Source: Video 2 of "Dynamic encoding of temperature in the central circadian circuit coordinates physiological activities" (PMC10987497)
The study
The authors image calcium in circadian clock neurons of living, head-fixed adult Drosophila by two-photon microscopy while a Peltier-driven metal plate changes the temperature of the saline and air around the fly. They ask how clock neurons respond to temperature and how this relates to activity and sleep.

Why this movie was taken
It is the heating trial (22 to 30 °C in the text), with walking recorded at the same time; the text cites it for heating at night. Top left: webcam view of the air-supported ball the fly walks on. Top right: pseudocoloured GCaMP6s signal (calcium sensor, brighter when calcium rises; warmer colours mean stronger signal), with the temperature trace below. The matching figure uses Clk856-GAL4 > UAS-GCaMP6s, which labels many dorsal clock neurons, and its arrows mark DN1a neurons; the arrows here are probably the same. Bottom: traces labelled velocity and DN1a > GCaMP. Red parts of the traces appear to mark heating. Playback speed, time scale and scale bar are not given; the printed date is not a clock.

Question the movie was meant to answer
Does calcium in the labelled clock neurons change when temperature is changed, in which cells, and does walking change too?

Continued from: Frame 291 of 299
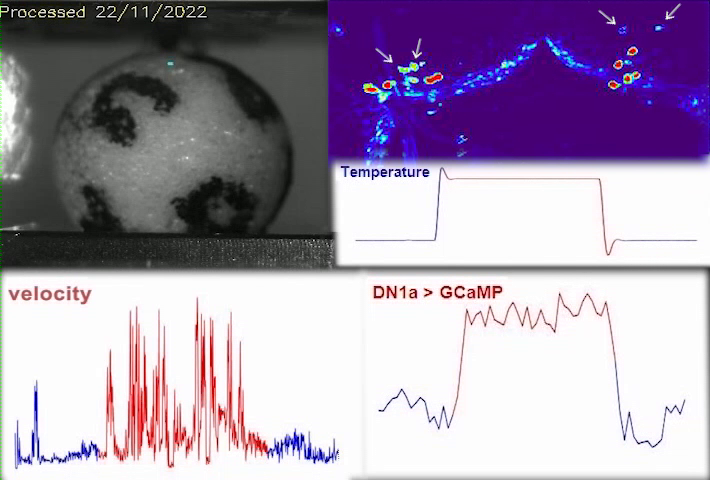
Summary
Dorsal clock neurons combine their internal clocks with sensory input to help time activity and sleep. Here warmth switched the arrowed cells, probably DN1a, into a lasting high-calcium state. No time scale is given, so times are frame numbers.

Before heating, all four arrowed cells showed a transient (frames 10–57) that took one pair to the display ceiling but was only about a fifth of the later heated rise in the trace; the fly walked in two short bouts and then stayed still. Temperature rose at frames 69–74. The arrowed cells brightened from frame 72 and all were high by 83, starting before the ball moved at 82. DN1a calcium held its plateau through frame 205 with no sag in the trace, while the fly alternated hard running with complete pauses.

Cooling began at about frame 209. The fly stopped then, and all four cells dimmed together, half-way by 216; the trace fell below its earlier range. By frame 291 the averaged trace had returned to that range, but the fly remained still.

In other work, DN1a is excited by warmth and inhibited by cold (PMC12361518). Release and return of cold-driven inhibition probably explain both switches, although direct excitation by heat is possible.

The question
The movie answers partly. The calcium response to heating is clear in the arrowed DN1a neurons: all four rise (72–83), stay high in steady warmth (to 205) and fall with cooling (208–249). Cells that change in the opposite direction argue against focus loss. The neurites are not a stable reference: they brighten with heating, fade from about 130 to 160 in steady warmth, and dip again on cooling, on both sides. Other clock neurons respond in different ways, but several sit at the display ceiling, hiding any response.

Walking changes too, with taller and more frequent bursts in warmth and stillness after cooling. On heating, calcium rose before walking, and it stayed high through pauses, so movement did not sustain it. On cooling, the stop and the first dimming coincide. In the study's separate cooling movie, the fly walks vigorously again while DN1a calcium is still low, so low DN1a calcium does not by itself prevent walking. One trial without manipulation cannot show that DN1a drives walking.

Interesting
1. Clock neurons divide by sign. One unarrowed spot near the nested pair, probably a cell, brightens in warmth about ten frames after the first DN1a and dims on cooling. The neighbour below the set-apart pair fades in warmth (frames 104–205), then climbs to the ceiling on cooling and stays there; a bright neighbour of the nested pair also fades and recovers. Cooling activates DN1p in other work (PMC6960142), so these may be DN1p. Fairly sure of the rise on cooling; the fade is less certain, because the neurites fade too. Another cell, bright before heating, dims on cooling and stays dim, so the network does not simply return to its start. Test: subtype-specific drivers, unsaturated imaging, and repeated cooling.

2. The DN1a trace overshoots downward after cooling and outlasts the temperature undershoot; the nested pair then recovers while the set-apart pair keeps dimming. This could be slow inhibition or after-effects of prolonged firing, with bleaching or focus adding to the asymmetry. Fairly sure of the dip, and of the difference between sides in the image. Test: per-cell traces, cooling without undershoot, and silencing cold-sensing inputs.

3. DN1a calcium is sustained while walking is episodic, suggesting a permissive state with bouts timed elsewhere. Tentative, since sensor saturation could hide faster signals, and the cooling movie shows that the state is not strictly required. Test: voltage imaging, and activating or silencing DN1a at constant temperature.

